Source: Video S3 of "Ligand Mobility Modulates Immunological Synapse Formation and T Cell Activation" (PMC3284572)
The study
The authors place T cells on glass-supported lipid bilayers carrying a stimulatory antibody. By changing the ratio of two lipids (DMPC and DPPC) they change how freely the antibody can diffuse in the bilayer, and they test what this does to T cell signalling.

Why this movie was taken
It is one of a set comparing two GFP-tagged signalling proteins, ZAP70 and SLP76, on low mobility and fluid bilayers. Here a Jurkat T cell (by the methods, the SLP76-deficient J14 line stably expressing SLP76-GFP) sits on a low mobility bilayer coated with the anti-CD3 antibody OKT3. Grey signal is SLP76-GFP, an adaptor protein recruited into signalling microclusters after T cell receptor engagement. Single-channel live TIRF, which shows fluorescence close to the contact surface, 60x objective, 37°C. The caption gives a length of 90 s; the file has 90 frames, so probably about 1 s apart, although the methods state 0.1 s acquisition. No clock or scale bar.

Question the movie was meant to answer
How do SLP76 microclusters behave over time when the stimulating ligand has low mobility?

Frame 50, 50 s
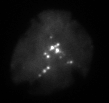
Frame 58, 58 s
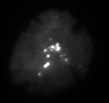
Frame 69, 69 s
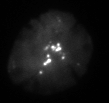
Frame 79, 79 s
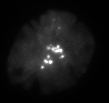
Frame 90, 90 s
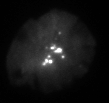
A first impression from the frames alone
Clusters from different sectors stop at about the same time around an empty centre. Seen: the right-hand cluster and the leading lower cluster both move inward until about 70-72 s and then hold nearly fixed positions to the end. With the static middle-left cluster and the upper group they enclose a gap that no bright cluster enters, while clusters further out keep moving until they abut the stopped ones. Inference: inward transport may end at a boundary, such as the inner limit of actin flow or an actomyosin arc, an organelle or centrosome region, or a ring of receptors that holds SLP76. The notes describe separate inner clusters but not this shared arrest. A chance arrangement of few clusters is possible.

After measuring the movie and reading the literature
Inward-moving clusters slow near one cell's centre
In one T cell, two signalling clusters coming from different sides stopped within about three seconds of each other beside a small empty patch, but others stopped at different times, so it looks like clusters slowing near the centre or chance, and not a shared event.

Tests that cannot be run come first: no actin, myosin or organelle marker was recorded, the movie ends 20 s after the claimed arrest, and there is one cell of this condition. The other SLP76 movie, on a fluid bilayer, does not show the slowing described below. Cause is therefore untested.

SLP76 microclusters in this cell travel inward and collect in the middle of the contact. The first reader saw two, one from the right and one from below, halt together near 70 s around an empty patch. Both halts are real: break points fall at frames 69-72, after which the clusters drift no more than a cluster that was static throughout. 

The shared arrest is not supported. Of eight bright clusters followed, two stop at that time. One was always still, three upper ones slowed between frames 32 and 57, one of these moved again, and two lower ones stopped near frames 85 and 88. A pair this close in time arises by chance in 32-85% of simulations with four to eight stops. Nor was the patch always empty: one moderate and one weak cluster were inside it earlier and a bright one lies at its edge late. The fluid SLP76 movie has equally large holes at all seven frames sampled.

What remains is dependence on position in this cell. About a centre estimated from all tracks, inward speed is 0.22 px/frame lower within 10 px than at 15-30 px (95% 0.14 to 0.33), and total speed falls too, also when the static cluster is left out. Four of five tracks sampled in both zones were slower inside. Radius explains 19% of the variance, time under 1%. The circle through the stopped clusters is weak: residuals reach 2.2 px when each point is left out, and end radii about the independent centre range from 3.4 to 16.7 px.

Fading actin flow is my inference. In Jurkat cells on mobile anti-CD3, actin velocity was measured to decay towards the centre while TCR clusters followed, and the source's own actin images show a late central hole on low-mobility bilayers. Jamming remains open for the lower clusters, which stop 4-5 px from others; the right-hand one had no bright neighbour within about 9 px. A sharp barrier is not shown.

The source plots what appears to be this cell's tracks without stopping times or a gap. I read this as one short example of a known kind of behaviour, of low interest until repeated in more cells with an actin marker.

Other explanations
1. Chance timing and arrangement of few clusters (about 0.25 as the whole story). For: 32-85% chance of a near-simultaneous pair; equal-sized holes in S4; end radii about the independent centre range from 3.4 to 16.7 px for bright clusters tracked into the last 10 frames; the fitted circle (radius 7.7 px, scatter 0.88 px) does poorly when each point is left out (residuals up to 2.2 px). Against: the speed drop with radius survives bootstrap over tracks.
2. Jamming or tethering against other clusters (about 0.15). For: cluster 5 stops about 5 px from clusters 1 and 2; cluster 7 stops 4 px from cluster 2. Against: cluster 6 stops 8.9 px from its nearest bright neighbour. Slowing near a crowded centre could itself be jamming; not separated.
3. A sharp barrier (inner edge of actin arcs, organelle, centrosome, receptor ring) (about 0.05). For: two abrupt stops. Against: gradual fall of speed, earlier occupancy of the gap, unequal stopping radii. Needs co-imaging, which cannot be run here.
4. Drift, focus or display artefact: unlikely for the two stops, since cluster 1 is a stable fiducial and outer clusters keep moving. Up to 26 saturated pixels in sampled frames limit the upper group.

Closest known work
Nearest: PMC2912367 (passages opened). Jurkat cells on mobile anti-CD3 bilayers; centripetal actin velocity decays towards the centre, actin depolymerises there, TCR clusters follow the flow. Same: inward transport fading with radius. Left as new: only the example, SLP76 on low-mobility ligand, in one cell.
PMC4956410 (passages opened): retrograde flow ends at a central actin-depleted zone in Jurkat; there STIM1/Orai1 enter the zone.
PMC5560663 (passages opened): actomyosin arcs sweep TCR clusters inward.
PMC6624021 (passages opened): LAT condensates with SLP-76 move to the cSMAC.
PMC12936205 (passages opened): outward cluster movement in primary T cells, reported missing in Jurkat.
PMC5778112 (passages opened): cites Nguyen 2008, VLA-4 inhibiting SLP-76 cluster centralisation. Nguyen 2008, Babich 2012 and Yi 2012 are cited by these papers and were not read; two ids tried from memory were not in the open collection. They may already show this for SLP76.

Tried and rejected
Common stopping time: rejected (breaks from about frame 34 to 88). Common radius about an independent centre: rejected. Circle through the stopped clusters: fits when fitted, poor under leave-one-out (residuals -0.91, -2.2, 0.24, -1.28, 1.4, 1.48, 2.21 px). Whole-cell change at frame 70: rejected, outer clusters sped up. Drift and frozen frames: rejected. Generality of slowing: fails in S4. Fixed-circle intensity test: uninformative, as the circle overlapped the upper group. Linking fails where upper clusters merge. Could not run: actin or myosin co-imaging, longer recording, more cells.

